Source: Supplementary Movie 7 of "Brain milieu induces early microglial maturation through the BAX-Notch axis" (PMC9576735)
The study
The authors use zebrafish and mouse embryos to ask how the surrounding brain, in particular its neurons, influences the early development of microglia, the resident macrophages of the brain.

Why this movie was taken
It is part of the tests in which calcium channel inhibitors are used to interfere with neuronal activity in otherwise wild-type larvae. Living, anaesthetised zebrafish larvae are filmed from 3 days post-fertilization; the paper's live imaging of this kind is of the midbrain. Red is coro1a-DsRed, which marks myeloid cells, including microglia and their precursors. Left panel: DMSO (solvent control). Right panel: nemadipine, a calcium channel inhibitor (the methods list 10 µM for 12 h from 2.5 days). Each frame is a confocal projection of 16 planes 5 µm apart (about 80 µm deep), taken every 5 min; the stated duration is 525 min. A clock at lower left appears to read hours:minutes, but its readings in the first and last frames (09:35 and 09:30) do not fit the stated duration, so frame order at the ends is uncertain. Scale bar 40 µm.

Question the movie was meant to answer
How do the red cells behave over time in the nemadipine-treated larva compared with the control?

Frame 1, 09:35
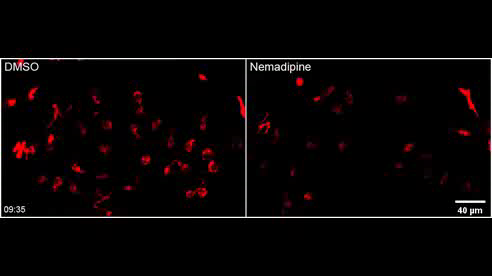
Microglial precursors are macrophages born outside the brain. In zebrafish they enter the midbrain from about 2.5 days and settle among its neurons, drawn by dying neurons and by IL-34 acting through Csf1r, as known from other work [PMC6451432, PMC9386030]. By 3 days those in the optic tectum are highly phagocytic and divide little [PMC6451432], and tectal microglia can remain amoeboid for weeks [PMC8501082], so settling and rounding up, not branching, mark maturation here. Nemadipine blocks L-type calcium channels, so it should dampen activity-linked calcium entry in neurons. The test is whether the myeloid cells still settle when that input is weakened, although the drug could also act on them or on other tissues directly.

The clock reads 09:35, so these are probably populations late in the recording. The control brain holds roughly three dozen scattered coro1a-DsRed cells. Several are rounded with dark centres, probably phagosomes holding engulfed material (or the nucleus), some are elongated or branched, and one lateral group is too tightly packed to resolve. The nemadipine-treated brain holds fewer, perhaps twenty, with one long bright cell at the edge that could be another leukocyte, since coro1a also marks neutrophils. This frame is coarsely rendered, so dimness and missing fine processes cannot be trusted in it. The gap may reflect reduced colonisation during pretreatment, but one larva per condition and differences in imaged depth leave that open.

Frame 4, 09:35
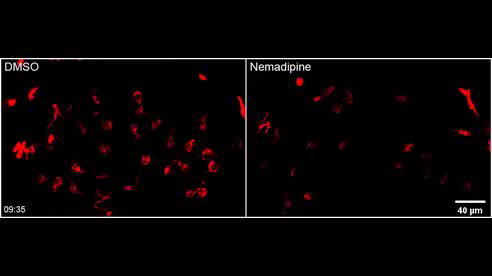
Neither population shows any change here. The clock stays at 09:35, and every coro1a-DsRed cell in both brains keeps its position and outline, including thin processes such as the arched one linking neighbouring cells in the control. Macrophages at this stage usually reshape their processes within minutes, as known from other work, so such complete stillness in both larvae, even in the long bright cell at the edge of the treated brain, most likely means a single time point is being held. It therefore says nothing about whether nemadipine changes motility.

If 09:35 belongs to the end of the recording, the sparser population in the treated brain could reflect fewer cells at the start, or hours of different entry, loss or movement during filming.

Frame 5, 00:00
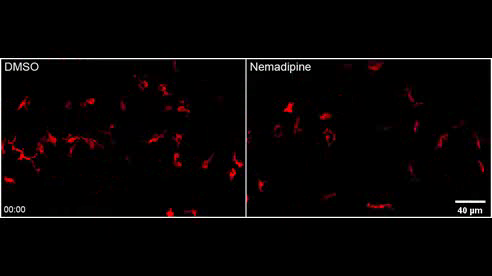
The clock now reads 00:00, so this is the start of filming, and the earlier 09:35 view most likely shows the populations about nine and a half hours later, not before. At the start, the control brain has roughly two dozen coro1a-DsRed cells, several of them stretched or branched. One lateral cell, or chain of touching cells, extends long forked processes, as macrophages do when they probe or crawl between neurons. The treated brain is sparser, with about sixteen to eighteen cells, including elongated cells and a ring-like one that could hold engulfed material.

Part of the deficit therefore precedes filming, which fits reduced colonisation during drug pretreatment. Comparing with 09:35, the control gains perhaps ten cells and becomes more rounded, whereas the treated brain gains few and many look dim. Entry or division could explain the control's gain, but tissue drift could too, and individual cells cannot be matched across this jump. Motility remains untested.

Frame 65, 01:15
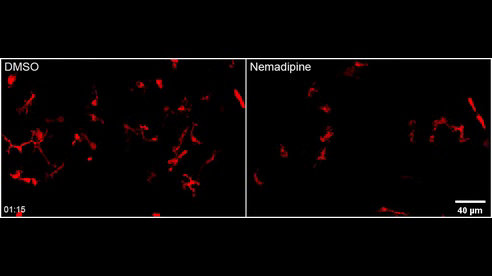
Control macrophages are probing from held positions, while the treated ones keep changing place. In the control, the lateral forked coro1a-DsRed cell stays put for 75 minutes as its branches swing, retract and reach a stellate neighbour, although overlap in depth could mimic contact; the two are clearly separate cells at 00:20. The stellate neighbour sends out a thin process that lengthens over tens of minutes. A cell anterior to them switches between compact, branched and stretched forms every 10-15 minutes with little net travel. Actin-driven protrusion probably underlies this, letting one macrophage sample many neurons for debris.

Under nemadipine, the cells are more mobile. After 15 minutes a cell still lies within 7 µm of about 70% of the sites first occupied in the control, but of only about a third in the treated brain. One stretched treated cell appears to cross the anterior midline, some 65 µm in the 20 minutes to 00:40, and others crawl, bunch and form an arched chain by 01:15. Their scarcity therefore cannot come from lost motility; they look more like precursors that have not settled. Smooth, rod-like cells near the edges of both brains may be passing leukocytes or precursors still outside the tissue.

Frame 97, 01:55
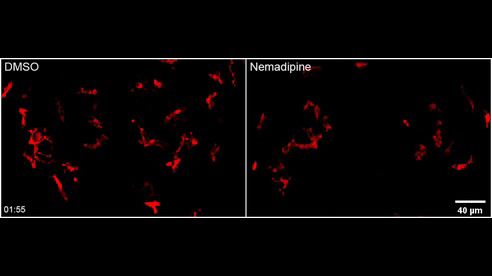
The forked control macrophage is changing ground. From about 01:35 its lateral arm is drawn in and its knobbed centre shifts some 15 µm medially, merging by 01:55 into the outline of the stellate neighbour. There a thick posterior trunk grows out and sprouts fine side branches. The neighbour keeps its own body and withdraws its thin posterior process by about 01:40. Because the two were separate earlier, a forked cell reeling itself in beside a stationary one fits better than one cell redistributing its branches, though the overlap prevents certainty.

In the nemadipine-treated brain, macrophages regroup quickly. The earlier arch separates into distinct bodies by 01:20, favouring a chain of cells over one cell. Another group lines up into a beaded strand roughly 100 µm long by 01:35, breaks up within five minutes, then branches laterally by 01:55. After 15 minutes a cell still lies near about 30% of treated sites, against about 54% in the control, so these cells are roaming more. Both brains keep a cell-poor strip between two lateral groups, so the empty centre is probably largely midline anatomy, and no clear population gain appears. Rod-like cells leave the edges within 5-10 minutes in both brains.

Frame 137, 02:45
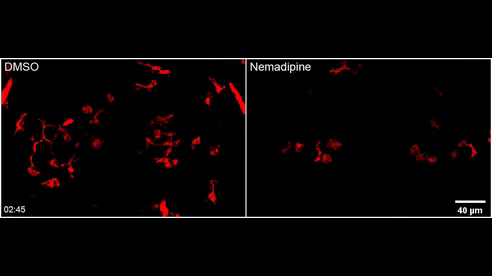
The crowded macrophage site in the control brain is separating into its members. The thick stellate body slides medially off the branched cell between about 02:15 and 02:40, leaving a slender arbor behind, so body and arbor were probably two cells. By 02:35 an elongated cell touches the arbor's lateral branch; ten minutes later that branch runs to a rounded body about 17 µm farther posterior, so a visiting cell seems to be crawling off while still tethered. A dim anterior cell stretches posteriorly from about 02:10 and by 02:35 is a compact ring beside the arbor. A posterior neighbour holds two probes of about 30 µm from 02:10 to 02:25, then retracts them. Another cell shows two dark-centred rings by 02:35, possibly phagosomes.

Under nemadipine, macrophages still stretch into long strands, but by 02:45 about fifteen mostly compact cells remain visible, in two groups either side of the midline. They keep shifting: after 15 minutes a cell lies near only about 30% of their sites, against nearly 60% in the control. The anterolateral elongated cell disappears within ten minutes, so migration out of the imaged depth is likelier than death, though death is not excluded.

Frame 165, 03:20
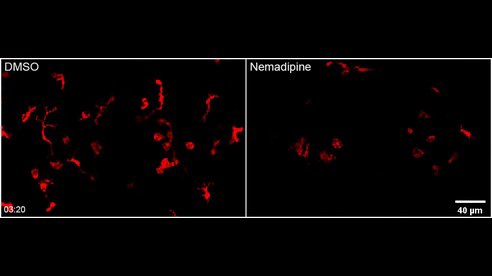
The control's thin network is resolving into separate cells. Between 02:50 and 02:55 the lateral link to the rounded posterior body is lost and its stump withdraws, while the forked macrophage stays put. By 03:20 its trunk has thickened as the link to another posterior neighbour thins, probably because membrane and cytoplasm are drawn back into it. This weakens the idea of one cell sliding along its process and favours a branched macrophage touching mobile neighbours. One of these extends a process of about 40 µm by 03:20. In the opposite group, a spindle-shaped cell appears to round up after 03:10, while an anterior cell that held a compact body for 25 minutes stretches out. Probing and compact states thus seem to be reversible.

Under nemadipine, the macrophages briefly form a ring or arch at 03:00, then separate. About fifteen mostly compact cells still flank the midline, so regrouping brings no net gain. Rod-like cells again come and go within minutes at the edges of both brains.

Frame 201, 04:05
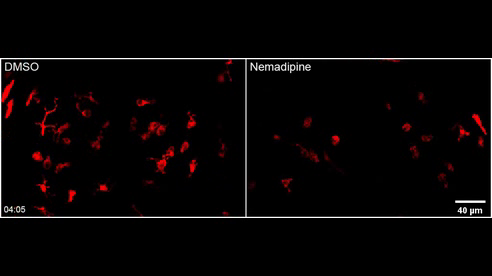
Control macrophages are alternating between crawling, contact and compact states. In the opposite group, the stretched lateral cell, about 40 µm long at 03:20, reaches toward a rounded neighbour by 03:35 and appears to touch it at 03:40. It then draws its mass together, is clearly separate by 03:55 and ends compact with short sprouts, probably through rear contraction after a probing extension. Farther laterally, a bright, mobile cell meets a dim one between 03:35 and 03:50 and leaves by 04:05 while a dim cell remains, which fits a passing leukocyte touching a resident. The forked macrophage keeps its posterior trunk until 03:55, then by 04:05 has shortened it and gained medial side branches, another redirection in place.

Under nemadipine, a clustered group stretches at 03:25 and spreads into five or six compact bodies by 03:40; a dim strand is present there by 04:05. About fifteen cells remain distinguishable, so the cluster is dispersing without clear recruitment, and the centre remains nearly empty.

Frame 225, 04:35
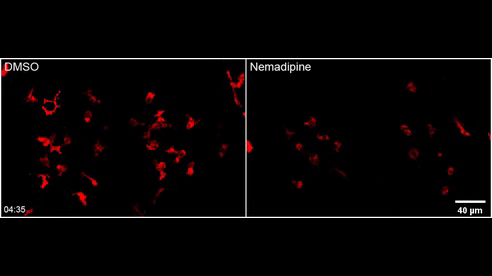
The forked control macrophage is letting go of its posterior territory and concentrating on its anterior one. Its medial branch touches a neighbour at 04:10-04:15, loses contact by 04:20 and shrinks. The posterior trunk then withdraws about 20 µm between 04:25 and 04:35, while an anterior side branch lengthens until the arms form a nearly closed ring some 20 µm across. Actomyosin contraction probably retracts one side as actin assembly extends the other. The ring might encircle neurons, but branches crossing at different depths would look similar. A rounded posterior neighbour polarises at 04:20, moves anteriorly about 20 µm by 04:30 and joins other cells, again showing that compact cells can mobilise.

Under nemadipine, a bright round cell becomes two-lobed at 04:20, stretches, and two small bodies lie there by 04:35. Division is possible, but separation of overlapping cells or fragmentation is not excluded. About seventeen cells are now distinguishable, close to the last count, and the centre stays nearly empty.

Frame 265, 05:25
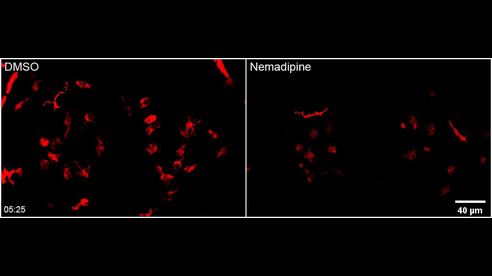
Control macrophages are swapping contacts around resident neighbours that hold their ground. The forked cell opens its near-ring by 04:50 and settles into a single curved process still reaching anteriorly by 05:25. The ring was therefore a brief branch arrangement, not stable enclosure of neurons. Posterior to it, bright irregular cells touch, separate and crawl among rounded ones within 5-15 minutes, while a dim round cell stays nearby. A large branched cell enters at the lateral edge between 05:15 and 05:25, so arrival from beyond the imaged area can raise local numbers without division.

Under nemadipine, a bright thin strand appears anterior to one group by 05:15 and spans about 45 µm by 05:25. It could be a newly arrived macrophage or a resident stretching out. Laterally, an elongated cell appears to compact around 05:00 and stretch again by 05:15 while rods pass beside it, so not every edge rod is a transient leukocyte. About nineteen cells are distinguishable, a marginal rise, and the centre stays empty.

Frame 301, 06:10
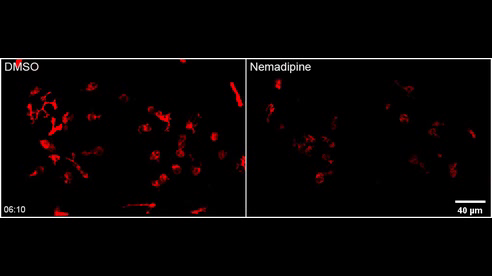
The forked control macrophage switches its search field and begins to shift laterally. It holds the curved anterior process, about 35 µm long, until 05:45, then pulls it in by 05:55 as two posterior arms grow, nearly closing a 17 µm ring at 06:00 that loosens by 06:10, when its branch point lies 10-20 µm from where it was. Similar rings recurring here suggest its arms follow spaces around the same neurons, though that is a guess. A posterior cell sends a 40 µm process to an irregular neighbour by 05:40, loses contact, then thickens the process by 06:10, probably by moving cytoplasm into it. Bright elongated cells come and go laterally within 5-10 minutes while rounded residents stay.

Under nemadipine, the anterior strand is a crawling macrophage. It contracts to about half its length by 05:30, stays branched, and can be followed anterolaterally at each step to 06:05, nearly 50 µm from its 05:25 position; by 06:10 two cells lie along its path. Other treated cells also drift, although several rounded ones hold their places. About nineteen cells remain, against roughly thirty or more in the control.

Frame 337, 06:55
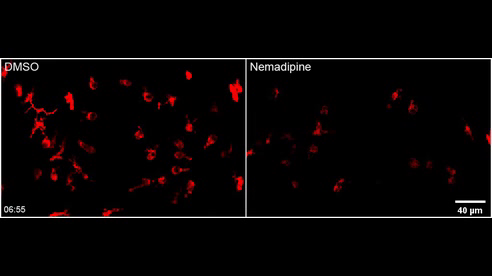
Control macrophages are docking onto one another around the branched cell. A bright irregular cell beside its lateral arm moves posteriorly at 06:15 and merges with the branch base by 06:25. The thick body this makes stays within a few micrometres until 06:55, and is more likely a second macrophage than a new cell body of the branched one. The slender arbor keeps probing anteriorly, with a medial branch of about 24 µm by 06:55. A posterior process from the joined cells reaches a rounded resident by 06:25 and appears to keep contact, while that resident hardly moves. Nearby, a bright smooth rod, about 30 µm long, touches the resident at 06:30. Compact, lobed bright forms follow, so it may be an amoeboid leukocyte that lingers rather than passes.

Under nemadipine, the medial cluster forms a chain by 06:25, bunches by 06:45, then disperses by 06:55. A rounded posterior cell crawls about 25 µm over 45 minutes, so even rounded treated cells drift. After 15 minutes a cell lies near about 40% of treated sites, against 70% in the control. Roughly seventeen to twenty cells remain against over thirty in the control, and no treated cell shows a comparable lasting arbor.

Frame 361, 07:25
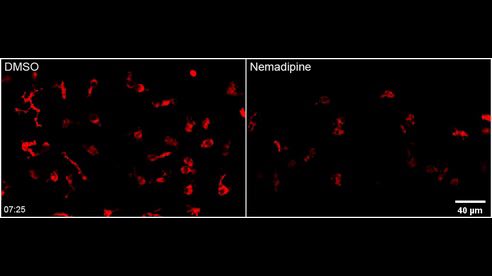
The macrophage that had docked on the branched control cell crawls off. It stretches posteriorly at 07:10, is a separate irregular cell by 07:15, about 30 µm from its earlier site, and by 07:25 extends an arm toward the rounded resident. The branched cell survives the separation, which supports two cells in contact. It pulls in its medial branch by 07:10 and keeps a thin posterior process whose link to the resident fades by 07:20, while its branch point moves some 10 µm anteriorly. Medially, an elongated cell appears to crawl anteriorly, roughly 40 µm in 20 minutes, compacting and re-stretching as if drawing in its rear; a dim body remains behind, either a resident or shed material.

Under nemadipine, macrophages still shift and pair up, while a bright rod at the lateral edge leaves within 15 minutes. About nineteen cells are distinguishable, against roughly thirty-five in the control. None keeps an extended arbor, although dim fine processes could be missed.

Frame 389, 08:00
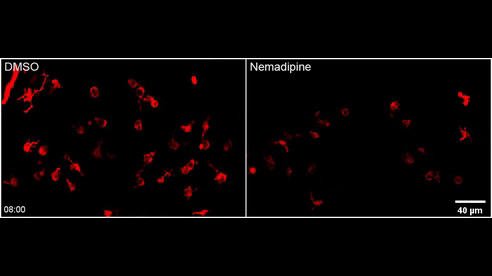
Control macrophages increasingly hold fixed places as rounded cells, while treated ones still roam. In the control, several neighbours are now rings, suggesting large phagosomes or excluded nuclei, and after 15 minutes a cell still lies within 7 µm of nearly three-quarters of the occupied sites. Under nemadipine the figure is under a half. The medial treated cluster disperses into separate bodies, one ring-like, so rounding up does not by itself mean settling.

Fast leukocyte-like cells also pass along the lateral edge of the treated brain. At 07:35 a very bright strand with two swellings, roughly 70 µm long, lies there. It gives way to separate short bodies by 07:40, so several cells in file is likelier than one stretched cell. The macrophage beside it is one of the treated cells that does stay: within 10-15 µm it rounds up, elongates, becomes V-shaped, then extends short fine processes. The treated total stays near nineteen, against about thirty-five in the control.

The forked control macrophage draws back its long posterior process, sends an arm laterally by 07:45 and keeps creeping anteriorly. By 08:00 a thicker body lies at its base, perhaps another cell docking. The 40 µm process medial to it retracts after 07:35, and its cell compacts.

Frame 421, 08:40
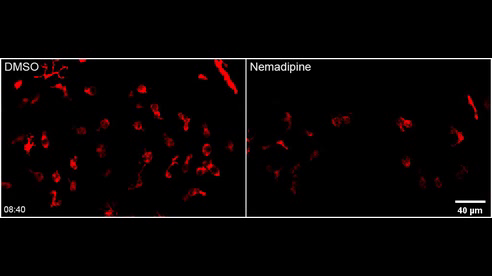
The branched control macrophage is migrating slowly toward the anterior edge. Its posterior hook retracts by 08:05, and the thick body at its base compacts and shifts about 15 µm posteriorly by 08:20, joined by a thin strand that breaks up around 08:30. The arbor itself can be followed at every time point and by 08:40 lies some 15-20 µm farther anterior, leaving only dim bodies at its old site. This repeats the 07:15 separation: a thin, branched cell travels while compact macrophages dock and leave. Posteriorly, a ringed resident extends a bulb-tipped process of roughly 15 µm by 08:20, then withdraws it by 08:40. Its own position, and that of its branched neighbour, barely changes.

Under nemadipine, fewer macrophages settle like this. Two anteromedial cells close from about 30 to 13 µm apart, and another pair gathers into one bright cluster; after 15 minutes a cell lies near about half of treated sites, against three-quarters in the control. Roughly eighteen to twenty-one cells remain, about half the control number. Bright rods recur along the lateral edges of both brains, one reaching about 50 µm in the control. Their smooth, repeatedly occupied paths suggest cells channelled along a vessel or tissue boundary, although neither is labelled.

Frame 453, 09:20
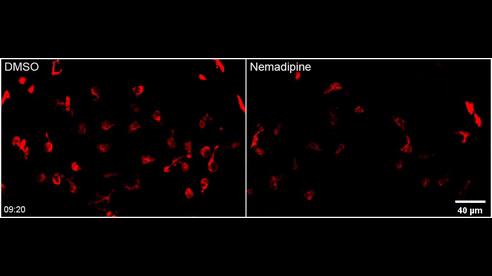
In the control, most rounded macrophages now hold their places while a few bright cells move between them. After 15 minutes a cell still lies within 7 µm of about 73% of control sites. One resident sends out its bulb-tipped process again, loses it by 09:05 and sends out another of about 14 µm by 09:20, so it probes from a fixed position. Posterior to the branched cell's old site, a ringed cell docks against the branched resident at 09:00 and stays. A bright lobed cell crosses that site medially, probably about 40 µm between 08:50 and 09:10, then leaves or merges with a neighbour by 09:20. The thin branched cell itself continues anteriorly and is now partly beyond the imaged field.

Under nemadipine, a cell lies near only about 43% of sites after 15 minutes. An anterior macrophage crawls about 60-70 µm over the interval, and others in its group spread medially, narrowing the cell-poor strip. About twenty-three cells are distinguishable, including two or three bright leukocyte-like ones, against some thirty-five in the control. Dispersal from overlap may explain this slight rise. The deficit thus persists in cells that are more mobile than the control's.

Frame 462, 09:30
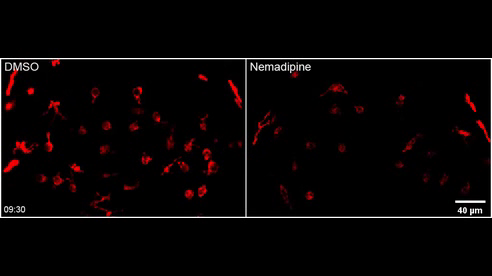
The two brains end with different behaviour as well as different numbers: control macrophages are mostly rounded residents that probe in place, whereas treated cells keep relocating. In the control, a rounded resident keeps its body and bulb-tipped process, and in the opposite group another withdraws a process of about 25 µm within five minutes. Mobile cells remain among them: an anterolateral cell goes from a T-shaped rod to a bar by 09:25 and a branched form by 09:30, casting fine processes of up to about 30 µm posteriorly, and an irregular lateral cell extends an arm toward the resident.

Under nemadipine, one cell sends a thin process anteriorly by 09:25, and its body apparently follows by about 25 µm at 09:30, suggesting actin-led advance with rear contraction. A lateral cell, or touching cells, forms a branched strand of about 45 µm, so treated macrophages can branch widely, at least briefly. Some twenty-one cells remain, against about thirty-five in the control, and those in the brain interior are dimmer than control cells. Fewer cells, still roaming, fits delayed settling, though one larva per condition cannot establish it. Rods still line the edges of both brains.

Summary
Microglial precursors enter the fish midbrain and settle among its neurons, as known from other work. The opening 09:35 frame follows 09:30 and belongs at the end.

At 00:00 the control holds about two dozen coro1a-DsRed cells and the nemadipine brain sixteen to nineteen. Early control macrophages are often stretched or branched (01:55) and probe from held positions. By 07:25-09:30 many are rounded or ring-like and stay put; one can be followed near the same place for all nine and a half hours. One thin branched control cell instead creeps anteriorly about 90 µm from 02:45 to 09:00 and begins to leave the field, while compact macrophages dock on it and depart (07:15, 08:30).

Treated cells string out over about 100 µm at 01:35, disperse into compact bodies by 03:40, and crawl throughout, one nearly 50 µm between 05:25 and 06:05. By 09:30 the control reaches about thirty-five cells and the treated brain about twenty-one. Arrival, division or unmixing of clusters could each contribute, though division is reported to be low at 3 days [PMC6451432].

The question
The nemadipine cells move more than the control cells. Over the movie, a cell still lies within 7 µm of a starting site 30 minutes later in 53% of cases in the control and 27% in the treated brain, where chance gives about 12% and 6%. The gap is present in every stretch of the movie, persists among compact cells alone (65% against 34%), and is not explained by the treated cells' dimness or by tissue drift. In the last two hours about twelve sites in the control are occupied almost continuously, against two or three in the treated brain (compare 07:25 with 09:30). In another movie of this study, the same measure gives about 17% for untreated 2-day brains and 67% for 3-day ones, so treated cells behave more like cells that have not yet settled. A few treated cells do hold their ground for hours.

The treated brain also has fewer cells at every stage, including 00:00, after pretreatment, and its interior cells become dimmer. Lost motility cannot explain this; reduced colonisation, poorer retention, survival or proliferation remain possible. One larva per condition, no neuronal activity readout here and possible direct drug effects leave the cause open.

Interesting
Treated cells round up about as often as control cells, yet keep moving (03:40 onward). Rounding and settling may therefore be separate steps, with only settling sensitive to calcium entry. I am fairly sure of the observation in these two larvae and unsure of the cause. An apoeb maturation reporter with a phagosome marker, in more larvae, would show whether compact treated cells have fed and matured.

Bright, smooth rods recur along the lateral edges of both brains within minutes (09:30). They may be neutrophils on a vessel or boundary, or precursors on the lateral entry route described in other work [PMC9386030]. The recurrence is clear and their identity is a guess. An mpx neutrophil reporter with a kdrl vessel reporter would test it.

The thin branched control cell behaves unlike its rounded neighbours: it travels slowly, rarely shows a clear body and is repeatedly touched by compact cells. It may be a late precursor or another macrophage type lying at a different depth; my confidence is low. Finer depth sampling with sparse photoconversion would show what it becomes.

